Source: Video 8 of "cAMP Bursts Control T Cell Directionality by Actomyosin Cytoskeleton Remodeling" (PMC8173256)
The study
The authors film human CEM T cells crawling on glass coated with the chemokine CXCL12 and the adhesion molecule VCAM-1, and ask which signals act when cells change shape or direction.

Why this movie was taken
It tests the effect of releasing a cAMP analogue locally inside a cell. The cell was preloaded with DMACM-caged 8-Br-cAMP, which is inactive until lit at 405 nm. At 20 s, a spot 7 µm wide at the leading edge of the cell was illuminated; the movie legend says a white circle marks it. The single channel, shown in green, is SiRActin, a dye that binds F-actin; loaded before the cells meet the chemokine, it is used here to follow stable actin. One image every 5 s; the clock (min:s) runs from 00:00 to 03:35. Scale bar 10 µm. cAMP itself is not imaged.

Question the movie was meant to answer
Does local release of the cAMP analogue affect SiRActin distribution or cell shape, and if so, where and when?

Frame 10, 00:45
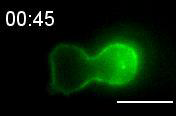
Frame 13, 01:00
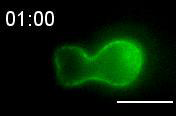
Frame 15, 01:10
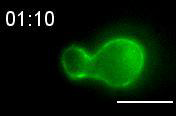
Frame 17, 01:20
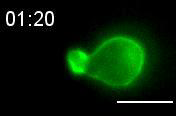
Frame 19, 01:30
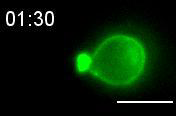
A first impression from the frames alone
The site given the cAMP analogue becomes the cell's stable-actin maximum and contracts, instead of lastingly relaxing. Seen: the front rim gains SiRActin by 00:45, dense patches form on both flanks of the front base at 01:05-01:15, and between 01:20 and 01:25 they fuse into one saturated mass as the lobe shrinks to a knob. Known: PKA restrains RhoA in other cells, so lasting local relaxation would be the simple prediction. Inferred: the pulse may trigger the cell's own front-collapse programme, or draw contractile actin to the site after a delay. Crowding explains much of the brightening, and saturation hides the true gain after 01:25. The filmed DMSO control stayed extended, but there is one cell per condition, and another cell in the study collapsed its front with no uncaging.

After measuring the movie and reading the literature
Released cAMP makes T-cell front contract, as published
In the one filmed T cell given a cAMP analogue at its front, stable actin builds up there and the front collapses into a bright knob about a minute later, which is the paper's own published result and also happens in cells given no analogue.

A crawling T cell keeps stable, myosin-rich actin at its rear and a dim lobe in front. Here a cAMP analogue is freed in that lobe at 20 s. The reader saw the site become the cell's stable-actin maximum and contract. In this one cell (1 of 1) the pixels agree: the lobe peaks at 65 µm² at 45 s and falls to 16-23 by 80 s, depending on threshold, and its brightest point passes the rear's between 65 and 70 s, before lobe saturation.

Several measurements limit the cause. The front rim was already brightening before the flash, from 27 to 44, then dipped to 24 before reaching 64 at 45 s. Mean brightness rises 2.4-2.7-fold from 25 to 75 s, but the total only 1.13-1.23-fold with a moving neck, or 1.50-1.73-fold with a fixed boundary. Crowding is therefore substantial and the true recruitment uncertain. The patches and knob lie at the body-side edge of the illuminated circle, not its centre.

Five other movies give context. A bright collapsing front appears without uncaging in three (Movies 3, 4, 7); in Movie 3 actin likewise gathers at the neck and then fills the front. It is absent in Movie 2 and in the single DMSO control, Movie 9, which stays extended with a dim front. The movie therefore shows ordinary retraction, and alone cannot show that cAMP triggered it.

The source paper tests that. Fig 5C prints this cell; Fig 5D reports retraction in about 53% of caged-cAMP cells against about 18% of DMSO cells over nine experiments; Fig 5E gives 35 s to actin relocalisation and 49 s to retraction. The authors conclude that local cAMP suffices to recruit stable actin and retract the lamellipodium. Without uncaging, myosin IIA follows SiRActin to the retracting front and traction rises there, after cAMP rises at the front. The reader's worry about one cell per condition is answered, and 'triggers the cell's own collapse programme' is the authors' model. Lasting relaxation was the reader's foil.

Seen: collapse and brightening. Inferred: that cAMP caused it in this cell, about 0.65 given the excess over controls. Untested in the passages I read: PKA or Epac choice, RhoA, and a myosin block. The nearest paper opened is the source itself; all that is left over is a boundary-dependent crowding caveat and a neck-side position also seen without uncaging. The finding is real, already published, and adds little.

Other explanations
1. Crowding without recruitment. FOR: from 25 to 75 s mean rises 2.4-2.7x while total rises only 1.13-1.23x with a moving neck. AGAINST: with a fixed boundary total rises 1.50-1.73x, and the rim gains by 45-55 s at 56-65 µm². Crowding contributes substantially: 0.75. Crowding is everything: 0.2. Widefield halo and focus leave this open.
2. Spontaneous or cycling retraction. FOR: 3 of 5 other movies; a regular 212 s period in oscillating cells; about 18% of DMSO cells; pre-flash rim rise. AGAINST: higher frequency with caged cAMP. About 0.3 for this cell.
3. 405 nm light. FOR: the paper allows illumination-induced events. AGAINST: 1 of 1 DMSO movie keeps a dim front below the body, p99 28-67 at sampled times from 25 to 215 s with body maxima 217-253. Overlaps rival 2; 0.05.
4. Coumarin fluorescence. AGAINST: SiRActin is read at 650/700 nm, and the rim dips rather than rises right after the flash. 0.02.
5. Lasting PKA relaxation. AGAINST: the lobe contracts, in 1 of 1 cell. This was the reader's foil, not the paper's prediction.

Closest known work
Nearest, opened: PMC8173256, the source: same cell, control, conclusion and delays. Left over: only the lobe-total measurement and the neck-side position of the patches.
PMC12457651 (opened, passages): same group, centrosomal actin and PKA in polarisation; cites the source as transient PKA activation; not front collapse.
PMC13483959 (opened, only the abstract available): cAMP/PKA raises ROCK-dependent contractility in melanoma; same sign, different cell, not local.
PMC7265309 (not opened, abstract): RhoA/Lfc actomyosin retracts protrusions of dendritic cells; similar outcome, different trigger.
PMC12113259 (not opened, abstract): optogenetic RhoA GEF gives retraction or protrusion; no cAMP.
Liu et al. 2010 (not opened, as cited): cAMP and PKA promote neutrophil rear retraction.

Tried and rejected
My first claim that total gain is only about 1.2x was narrowed: a fixed boundary gives 1.50-1.73x. Automatic neck tracking failed (sums discarded; a check finds no neck from 85 s). Movie 9 segmentation was unreliable (haze merges, front lost late). The Movie 9 fixed circle ROI in a check is later crossed by the body and its position was only roughly placed, so it was dropped after 30 s; the control rests on the images and the front-below-body p99, itself affected by body halo. Its p99 also reaches 98 at 20 s because of the drawn circle. Movie 4 fixed half-plane totals: 17.5k to 29.9k from 210 to 240 s, mean 77 to 134, a larger total gain without uncaging, against cAMP-specific recruitment, but coarse. Main-movie totals after 80 s not interpreted (saturation, knob cut by the neck line). Frame 5 not used (circle drawn). The post-flash rim dip (44 to 24) goes unexplained: bleaching, protrusion and focus cannot be separated.

